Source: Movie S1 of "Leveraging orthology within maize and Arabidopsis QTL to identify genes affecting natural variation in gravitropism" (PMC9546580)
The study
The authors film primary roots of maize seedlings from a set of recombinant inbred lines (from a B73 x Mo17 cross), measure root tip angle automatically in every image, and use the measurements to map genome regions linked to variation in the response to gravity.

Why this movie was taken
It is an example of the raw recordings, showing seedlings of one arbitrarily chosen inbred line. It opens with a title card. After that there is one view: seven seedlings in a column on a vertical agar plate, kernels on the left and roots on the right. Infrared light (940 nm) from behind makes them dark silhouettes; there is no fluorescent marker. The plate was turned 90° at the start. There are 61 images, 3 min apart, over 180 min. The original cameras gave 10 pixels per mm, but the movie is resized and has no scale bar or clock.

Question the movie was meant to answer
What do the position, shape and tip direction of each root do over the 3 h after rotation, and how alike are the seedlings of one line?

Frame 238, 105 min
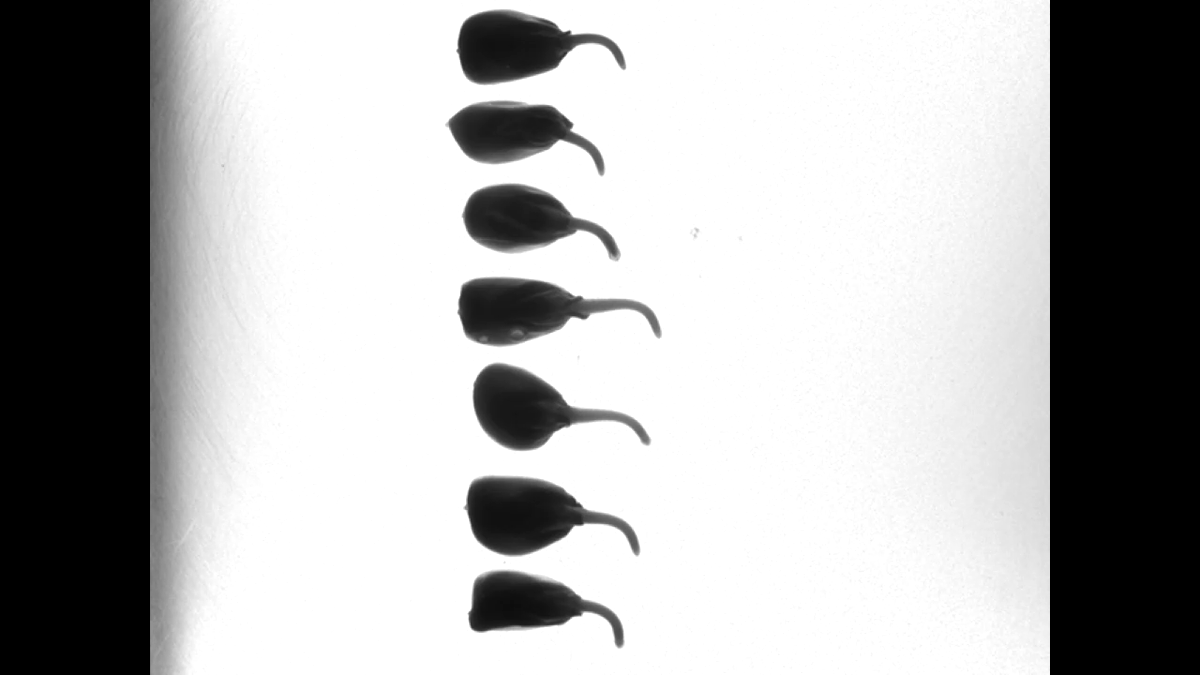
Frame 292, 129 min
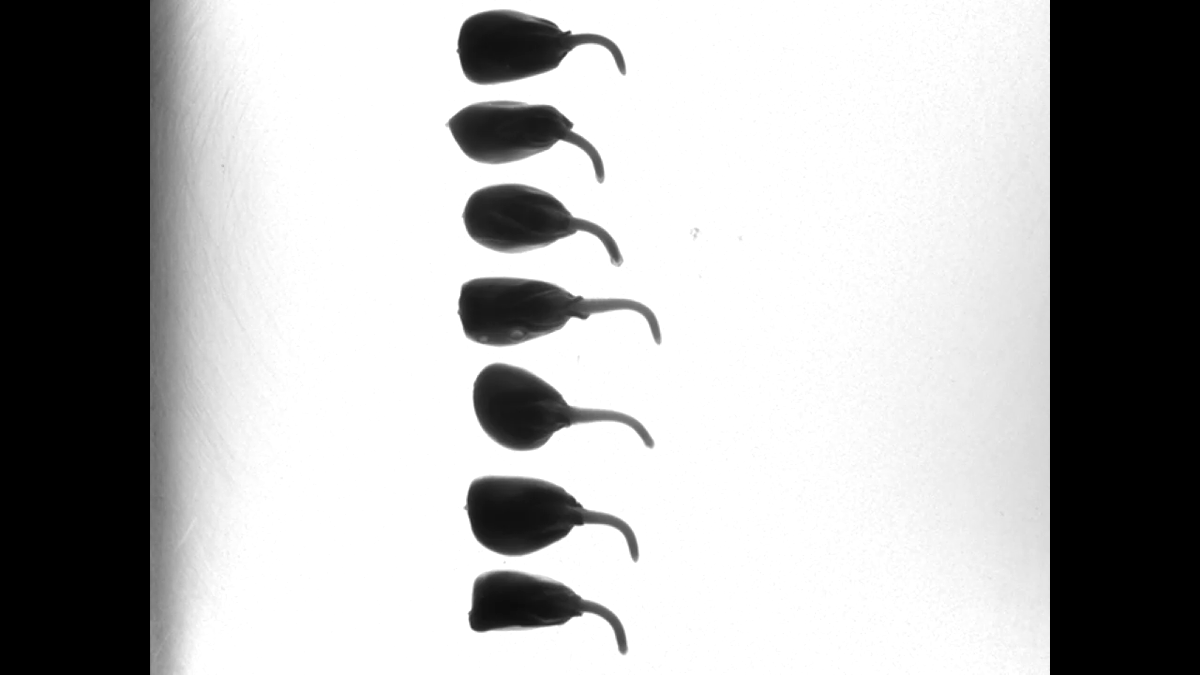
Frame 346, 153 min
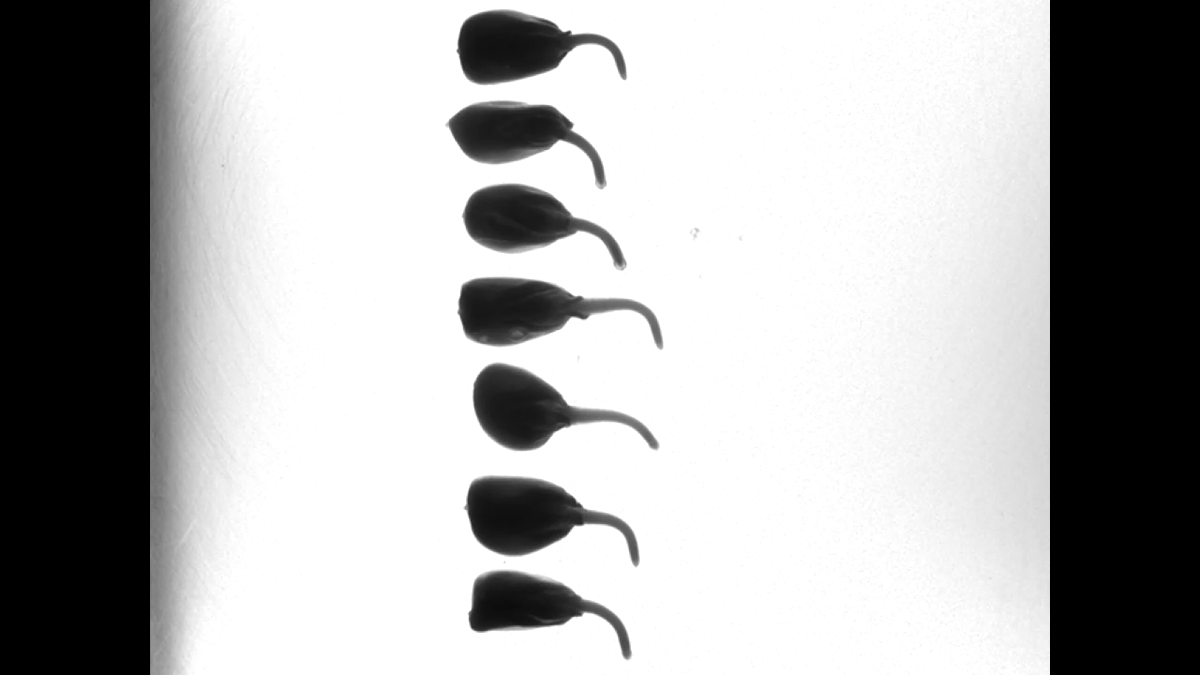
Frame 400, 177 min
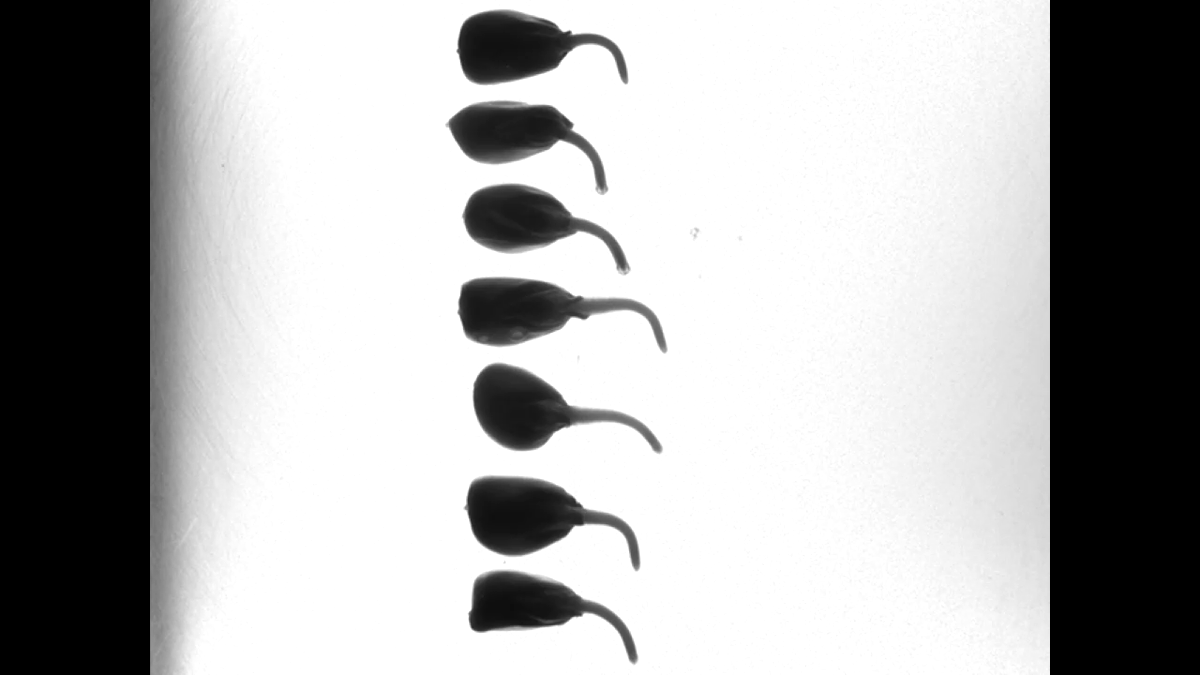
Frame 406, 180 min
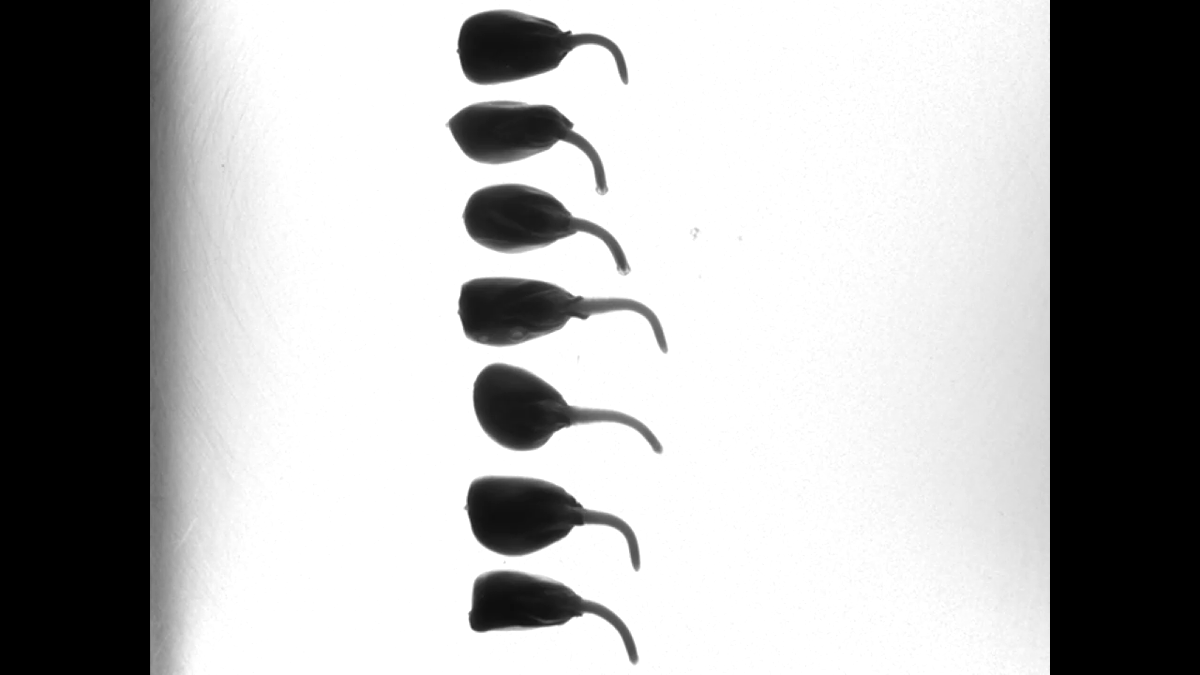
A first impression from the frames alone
One root stops turning at about 56° below horizontal but keeps elongating at its former pace. Frames: the fifth root starts bending with its siblings, stalls near 56° by about 80 min, and still grows obliquely outward and down until 180 min, ending near 55°. Growth arrest cannot explain the stall because length gain continues. Arrival at vertical cannot either. Established knowledge: in Arabidopsis the auxin asymmetry can fade well before vertical. Inference: in a near-isogenic sibling, turning has been switched off separately from elongation, through early loss of asymmetry, lost tissue response, amyloplasts not resettling, or agar resistance. It is the clearest outlier in a line assumed to be uniform.

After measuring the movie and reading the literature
One root stops turning early, keeps elongating
One of seven sister maize roots stops turning at about 56° below horizontal yet keeps elongating at the same speed, but roots that level off this far from vertical are ordinary in this assay and are shown in the source paper.

The cause of the stall cannot be tested here: one root in one movie, silhouettes only, no second rotation. What can be seen is the following.

The observation holds for 1 of 7 roots. All seven begin turning together, and the fifth does so as briskly as its sibs (69°/h at 30-60 min; sibs 55-77). It levels off early, with 95% of its plateau by 72 min. On reaching 55° it turns 19°/h; all six sibs pass that angle at 51-100°/h. Its plateau is 56° against 71-85°, whatever threshold or window is used. Elongation is unchanged, 10.2 px/h before and after. Neither growth arrest nor arrival at vertical explains this.

After the stall the tip points at 56° but travels at 29°, and the bend broadens. This looks like unbending. A model in which tissue 10-52 px behind the tip only stretches predicts the later shape to within 1°, and the same model fails by 13° or more in all seven roots while they turn. That supports the first reader's point that net differential growth stopped while elongation continued. It is not proof. The zone was fitted afterwards and suits the siblings badly, and a shorter zone would leave room for bending balanced by straightening.

Of the reader's refutations, out-of-plane growth fails on geometry: leaving the plane can only steepen a projected dip (inference, horizontal camera axis). A lodged tip is unlikely: the root neither slowed nor buckled, and root 7 has an equally blunt tip yet reaches 81°. Mild drag on agar remains possible. Auxin, tissue response and amyloplasts are untested.

What falls is the sense that this is exceptional. All seven roots stop short of vertical. Figure 1A of the source shows, by eye, four of five roots on a plate ending near 50-60° and one steeper. Its parental means are near 45° and 62°, its line means span about 20-80°, with near-linear elongation in the parents, and steady-state angle is a mapped trait. Other maize control roots hold about 80° for hours. Root 5 is about 5 sibling SDs low on this plate, but only about 1.6-3 SD low by the single-root spread implied in Figure 1B (inference). 'A line assumed to be uniform' is too strong.

What remains is small: why one seedling stopped short of its six sibs. The authors' per-seedling data could show whether stopping angle varies independently of turning rate; turning a stalled root again would show whether it can still respond.

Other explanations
1. Early loss of auxin asymmetry (tipping point). Compatible but untested: no reporter. A mechanism for the best explanation, not a competitor. About 35% as its cause.

2. Straightening balances continuing gravitropic bending. For: angles at fixed distances from the base fall between 81 and 180 min (s=50: 32 to 24°; s=60: 46 to 35°; s=70: 56 to 43°), while the last 15 px stay bent by 11-19°. If the growth zone is confined to about 34 px from the tip, stretching alone leaves 2.2° error, which would favour this. Against: a 10-52 px zone needs neither process. Cannot be separated. About 20%.

3. Agar drag, adhesion, or a lodged tip. Against a full block: no slowing, no buckling, curvature decreases. For: the tip became blunter (width 3 px from the tip 6.5 to 8.5 px). But root 7 is equally blunt (6.5 to 8.5) and reaches 81°, and roots 2 and 3 form larger halos at 82 and 71°. Mild friction is not excluded. About 15%.

4. Out-of-plane growth. Essentially excluded if the camera axis is horizontal (inference): leaving the plane makes a projected dip steeper, never shallower. Projected elongation did not fall. Under 3%.

5. Angle-measurement artefact. Excluded: three thresholds, two windows, visible by eye.

6. Mislabelled kernel. Kernel 5 has a distinct outline, but outlines vary across the plate; not testable. About 5%.

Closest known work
PMC9546580 (source, opened): nearest. Same assay, sub-vertical steady angle with continuing elongation, treated as a mapped trait; Figure 1A shows comparable end angles in single seedlings. Different: curves are averages, and no sibling is followed alone. Left as new: only that one seedling of this line stopped about 23° short of its six sibs.

PMC7010715 (opened): maize control roots level at about 80° from horizontal by about 200 min and hold to 720 min; on a clinostat, control roots straighten after reaching about 45°. Different: means, and the 45° case is on a clinostat.

PMC10773994 (opened, passages): Arabidopsis model of tip angle from gravity sensing, curvature sensing and growth; curvature changes are confined to the growth zone. Different: the tip eventually aligns with gravity.

PMC12646229 (opened, passages): angle-dependent auxin asymmetry and bending in Arabidopsis; its reference list cites Band 2012 on the tipping point, which I did not open.

PMC6288823 (opened, passages): tomato natural variation in tip angle; line means.

PMC13577761 (abstract only): wheat and rice set-point angles.

My ten searches found no paper reporting one stalled sibling in a maize line.

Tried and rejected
First length measure (geodesic path) cut the inside of the bend and gave a false mid-movie slowdown, and root 2 was cropped; replaced by midline arc length and a larger crop. Grey-level kymographs gave no reliable moving marks in root 5, so local growth could not be measured. I first read the falling angles at fixed positions as active unbending; the stretching-only model explained them, so that claim was withdrawn. The model's fitted zone is not a measured growth zone: it differs widely between roots. Literature searches: checks (ten queries allowed, eight used; 'ten' in the literature field should be read as eight).

